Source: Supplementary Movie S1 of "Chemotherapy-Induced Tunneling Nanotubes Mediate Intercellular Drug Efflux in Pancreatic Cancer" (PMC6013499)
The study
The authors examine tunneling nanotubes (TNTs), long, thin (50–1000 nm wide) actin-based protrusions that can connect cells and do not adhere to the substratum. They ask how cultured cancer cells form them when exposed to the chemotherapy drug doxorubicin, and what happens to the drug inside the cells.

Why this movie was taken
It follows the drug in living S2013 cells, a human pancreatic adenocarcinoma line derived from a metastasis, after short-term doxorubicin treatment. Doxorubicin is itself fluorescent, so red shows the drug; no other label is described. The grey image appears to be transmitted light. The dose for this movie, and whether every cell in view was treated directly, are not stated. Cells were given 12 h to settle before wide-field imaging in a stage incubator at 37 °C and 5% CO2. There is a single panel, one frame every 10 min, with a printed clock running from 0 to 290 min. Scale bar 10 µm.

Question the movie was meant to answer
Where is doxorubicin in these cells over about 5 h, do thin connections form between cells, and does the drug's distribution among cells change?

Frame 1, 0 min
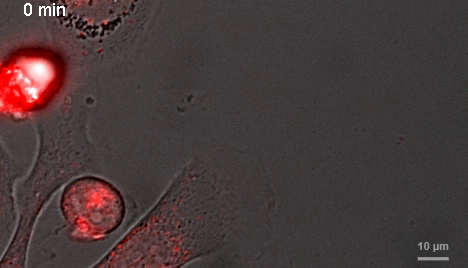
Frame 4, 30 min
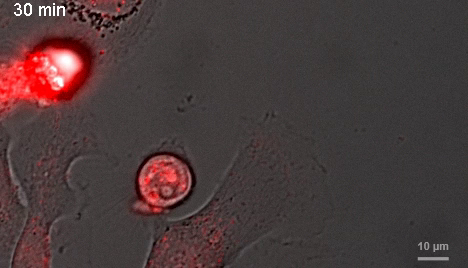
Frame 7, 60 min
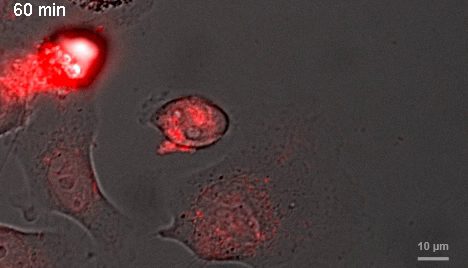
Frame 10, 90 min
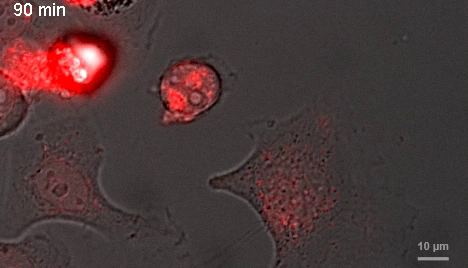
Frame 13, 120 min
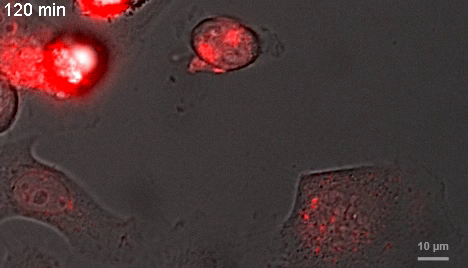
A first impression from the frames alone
The thread may have started as a membrane tether caught on a deposit that was there before the cell arrived. Seen: a dark doublet lies on the bare substratum from 0 min. The small cell crawls across it at about 50-100 min. Afterwards one dark speck sits at essentially the doublet's original lower position, and another lies several µm from the other half. The knob appears on the flank at 90 min and at 110 min lies almost against that second speck. From 120 min it moves off with the cell on a growing stalk. So at least one 'remnant' noted in the cell's wake was there beforehand. Established: pulling on membrane stuck to a point can draw out a thin tether. Inference: sticking to debris and then migrating away, rather than contact with another cell, could have seeded this TNT-like thread.

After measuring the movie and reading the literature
Debris sat nearby but did not anchor thread
In one cell of one movie, two debris specks were crossed and one probably shifted by about 8 µm, but the knob of the cell's trailing thread moved in all six ten-minute steps measured after it appeared, so it was not then held by the debris; how it first arose was hidden and remains unknown.

The decisive event cannot be seen. The knob on the small cell's flank is first isolated at 90 min, while the upper half of the debris doublet has been hidden since 60 min, and a search for the knob in earlier frames found only a weak spot inside a ruffle. What started the thread is therefore untested. Everything here concerns one cell and one thread.

What is seen agrees with the first reader. Two dark bodies lie on bare substratum from the start. After the cell has crossed, the lower one is in its old place within half a pixel, the upper site is empty, and a compact speck lies 8.1 µm away. Drift does not explain this. The second speck is probably the displaced upper half, but it is 12-45% darker and was not followed through the hour it was hidden.

What can be tested is whether the debris held the thread's tip afterwards. A held tip should stay put while the thread lengthens by as much as the cell travels. The knob moved in 6 of 6 intervals between 90 and 150 min, 3.1-5.6 µm each time. Its gap to the cell was already growing before it passed 1.7 µm from the second speck at 110 min. In the next ten minutes the cell travelled 6.9 µm and the gap grew 0.5-1.3 µm, depending on how the cell edge was drawn. Holding by the debris in this period is not supported.

Some measurements cut the other way. The knob lags the cell throughout, so drag or a weak sliding attachment may act on it; following its cell is expected of any attached knob; and the second speck probably lay at the stalk's base at 100 min. A remnant of a retracting lamella is the simplest origin, but it is an inference.

The only other movie has one debris particle beside a process; the particle was later carried off and the process persisted. That is 0 of 1 for a debris-drawn thread.

Fig 5A begins at 120 min, too late to show the origin, and no passage or supplement found discusses it. The nearest paper opened links nanotube length to migration after cells part (PMC5357912). Little is left as new.

One incidental flag: the 180- and 200-min frames are the same image, in the movie and apparently in Fig 5A, yet Supplementary Fig 6 gives them different values.

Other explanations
1. Tip held by the deposit while the cell leaves (first reader's tether): about 5%. For: 1.7 µm approach at 110 min. Against: motion in 6 of 6 intervals, and too little lengthening after the pass.
2. Brief hidden sticking before 90 min that started the knob, then release: about 8%. Untested; no positive evidence. Against: at 90 min no dark body as strong as the specks is visible beside the knob, though one could be under the cell.
3. Weak sliding adhesion to the substratum generally: about 15%, compatible with the kept claim. For: persistent lag. Untested.
4. Second speck newly shed, upper body taken up: about 20%. For: darker, slight red excess at 110 min (10.8 against local 7.0). Against: 7.2 by 130 min as the bright cell leaves. This concerns the speck, not the thread.
5. Drift or splice: excluded for frames 1-14.
Rivals 3 and 4 overlap with the main account, so figures do not sum to one.

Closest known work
NEAREST, OPENED: PMC5357912 (passages): nanotubes drawn out by parting cells or by protrusion; length linked to migration. Same: thread lengthens as a cell migrates. Differs: two cells in contact at the start, virus infection, no debris. Left as new: only a single example of a knobbed thread lengthening behind one cell without a visible partner; no mechanism.
PMC13237313 (opened, passages): two TNT modes, protrusion and dislodgement; no debris mode in the passages found.
PMC6627088 (opened, passages): tubes pulled by tweezers, flow or pipettes; vesicles at tube tips.
Abstracts only, not opened: PMC6750930, PMC10397319, PMC2518865, PMC8230032. They concern membrane left by moving macrophages, migrasomes on retraction fibres, particle transport along protrusions and anchored leukocyte tethers.

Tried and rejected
Stationary-tip test: came out against anchoring (6 of 6 intervals moving), with the lower speck as a stationary positive control. Mask sensitivity of the gap: widened my 0.5 µm to 0.5-1.3 µm. Seed-free knob search before 90 min: no isolated knob, so origin is not traced. Drift: rejected (its later registrations fail because cells or arrows enter the patch and were not used). Drug-laden shed speck: red excess transient, so undecided. Backward step at 190 min: rejected as a probable mis-ordered frame. Ruffle at 70 min as carried debris: cannot be told from other ruffles. S2 debris-ended process: process persists after the particle leaves.

